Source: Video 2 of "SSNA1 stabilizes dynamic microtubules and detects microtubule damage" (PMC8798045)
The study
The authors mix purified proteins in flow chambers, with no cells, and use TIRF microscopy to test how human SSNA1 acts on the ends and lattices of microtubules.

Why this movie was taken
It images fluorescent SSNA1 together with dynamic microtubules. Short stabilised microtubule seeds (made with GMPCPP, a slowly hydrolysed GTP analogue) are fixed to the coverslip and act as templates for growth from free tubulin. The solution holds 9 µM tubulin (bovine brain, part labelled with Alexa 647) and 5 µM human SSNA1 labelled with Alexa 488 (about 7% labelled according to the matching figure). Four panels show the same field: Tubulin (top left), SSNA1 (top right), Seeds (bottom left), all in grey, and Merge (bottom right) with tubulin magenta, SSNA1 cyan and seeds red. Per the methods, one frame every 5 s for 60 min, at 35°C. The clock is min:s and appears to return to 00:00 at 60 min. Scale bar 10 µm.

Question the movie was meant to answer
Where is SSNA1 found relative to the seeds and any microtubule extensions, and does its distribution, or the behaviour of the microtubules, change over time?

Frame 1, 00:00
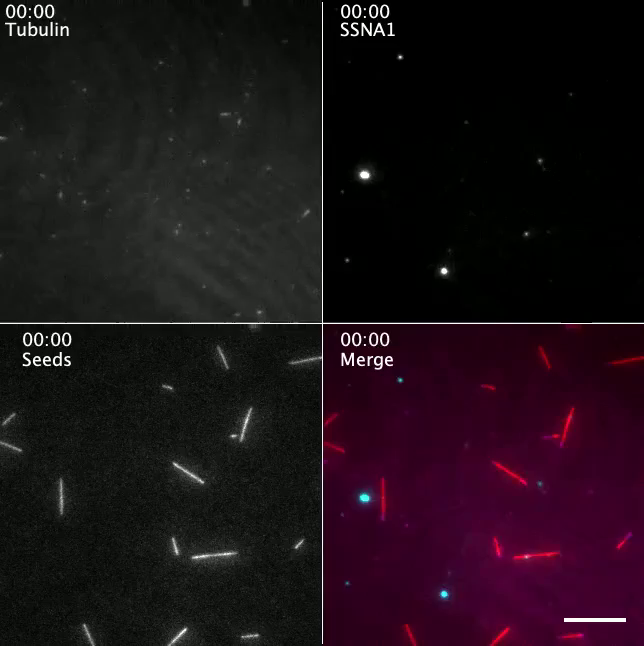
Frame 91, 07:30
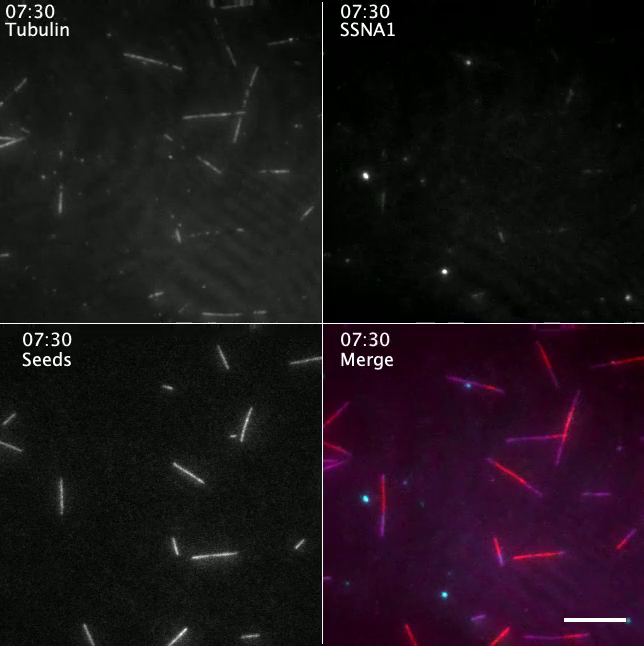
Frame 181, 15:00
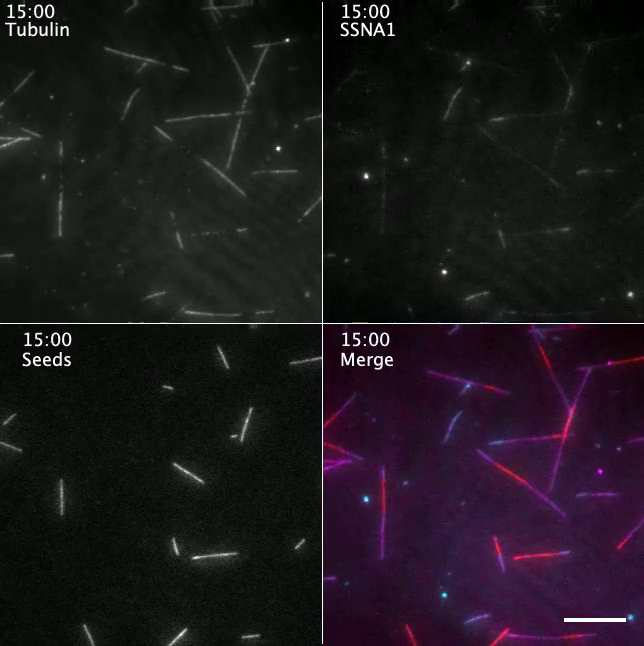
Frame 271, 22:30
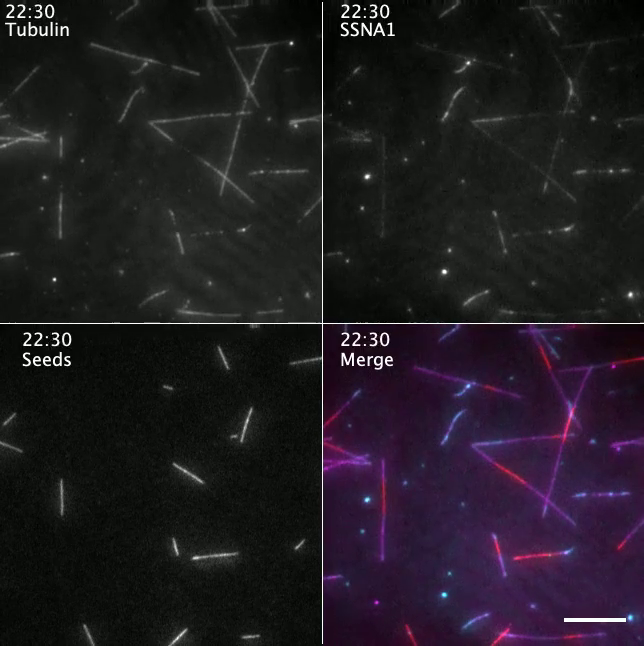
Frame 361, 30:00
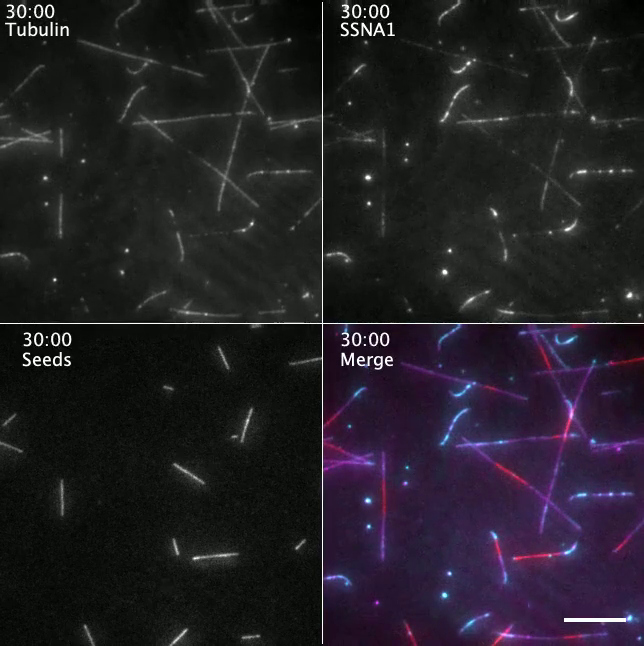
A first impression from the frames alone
Extensions resist collapse before a visible SSNA1 coat exists. Seen: in the first 10–15 min most extensions carry faint or no visible SSNA1, yet none followed shrinks back to its seed, and losses stay near 1 µm or less. From the notes: in the authors' paired tubulin-only chamber at the same tubulin concentration, extensions shorten continually. Inference: stabilisation seems to come before the conspicuous coat, so a few molecules at the tip or sparse lattice sites may be enough. The later coat could then be a separate phase with other effects, such as curvature. About 7% labelling could hide considerable binding.

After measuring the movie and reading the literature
Fewer microtubule collapses while SSNA1 is dim
Between 5 and 15 minutes only 4 of 15 microtubule arms grown with the protein SSNA1 shortened noticeably, against 22 of 30 without it, even where SSNA1 was still dim at the tip, but whether this protection starts before SSNA1 is there at all cannot be told from this movie.

What could not be tested comes first. The claim needs collapse rates before SSNA1 arrives. In the first five minutes the display is clipped to black beside most arms at the start (79% of background pixels), and there are only 2 losses in 27.7 arm-minutes. That matches the control statistically (16 in 132, p=0.76) but is too little data to show equality. Both losses are full collapses of one edge arm, so 'none shrinks back to its seed' is wrong for 1 of 15 arms.

From 5 to 15 min the stability is clear. Four of 15 arms shorten by at least 0.8 um, against 22 of 30 arms in the authors' tubulin-only chamber (p=0.004; rate ratio 0.17, 95% 0.04-0.36). The chambers are not paired, but the SSNA1 half of Video 1 is suppressed as well, from its first five minutes (1 in 75 arm-minutes). There SSNA1 is unlabelled and the extensions are already grown.

Is this before the coat? Partly. Several arms already have bright patches at this stage, so I sorted arm-time by SSNA1 at the tip. With dim tips there are 3 losses in 68.3 arm-minutes on 12 arms (p=0.008 against control); with intermediate tips 1 in 35.2; with bright tips 0 in 29.7. Losses are thus already rare while tips are dim, which favours the first reader. But dim is not absent: mid-arm signal exceeds the beyond-tip null on 10 of 12 arms at 5-7.5 min, and the authors measure end signal at 3 min. At 7% labelling, molecule numbers are unknown. Dim tips may also be enriched in slow minus ends, which I did not identify.

Later losses give mixed evidence that SSNA1 stops shrinkage. The edge arm that twice collapsed stops at a stretch at 11 min (16.0 kept, 4.4 lost); two other losses show weaker contrast and one almost none. The paper reports stretches as rescue sites.

Seen: fewer losses at dim tips, in one field, 15 arms. Untested: that dim SSNA1 causes it, that a few molecules suffice, and that two stages exist.

The paper already separates effects by dose, and Fig 2A shows shrinkage before accumulation. Fig 3, now opened, shows stretches and late curls from this reaction, not collapse against time. For CLASP, fewer than ten molecules suppress catastrophe. What is left as new is the time order for SSNA1, a modest point that raw data could settle.

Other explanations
1. Very few molecules at tip or lattice suffice, before any layer. For: Video 1 is suppressed in its first 5 min; 0/23.7 arm-min with no patch >8; CLASP precedent. Against: both full collapses occur when SSNA1 on that arm is undetected (1.0-2.0 over background); Video 1 arms are already grown at clock zero, so SSNA1 had time to load; CSPP1 authors note SSNA1 needs 0.5-5 uM. Occupancy cannot be counted at 7% label. About 0.15.
2. Arm age, length and polarity: short or slow ends collapse less. For: only 27.7 arm-min in 0-5 min; control rate rises 0.121, 0.157, 0.211/min; fastest main arm 0.87 um/min vs control 1.29. Against: authors' dose series shows suppression at both ends scored separately. About 0.15.
3. Chamber difference: Video 1 control and Video 2 are not paired. Against: Video 1's own SSNA1 side is suppressed. About 0.1.
4. Display clipping: shown as a contributor to 'no SSNA1'; it is not a cause of stability.

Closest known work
Nearest: PMC8798045 (source, opened): same protein, catastrophe suppression, progressive accumulation, dose separation, rescue at stretches; not stated: that losses are already rare while tips are dim. PMC6035287 (CLASP, opened): fewer than 10 CLASP2alpha molecules at the tip suppress catastrophe and fewer give rescue, without immobile lattice clusters; same kind of idea, different protein, with molecule counting that SSNA1 lacks. PMC9948759 (CSPP1, opened): 10 nM suppresses shrinkage to the seed; remarks that SSNA1 is much less potent. PMC12350680 (C. elegans SSNA-1, passages opened): returned passages contain no dynamic-instability assay. PMC9589210 (tau patches and shrinkage; abstract only). Left as new: only the time order, suppression before bright tip stretches, in one field of view.

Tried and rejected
My first reading, that bright stretches come only after the stable 5-15 min window, was too broad: 58.7 arm-min of that window already carry a patch >16; replaced by binning on tip brightness. A switch at about 5 min: not shown (p=0.28; 0.13 with the unseeded filament). Dependence of loss rate on SSNA1 brightness within the movie: not shown. First-10-min comparison as the first reader asked: 4 hits/87.7 vs 37/272.2 arm-min, p=0.03, but one hit is the arm-K spot and both full collapses lie in 0-5 min. Video 1 SSNA1-side 'losses' after 10 min appear to be line-crossing errors. Video 3 as a before-coat test: overexposed and disturbed by flow at 2 min. Not possible here: occupancy (7% label), highly labelled SSNA1, dose series with coat readout.

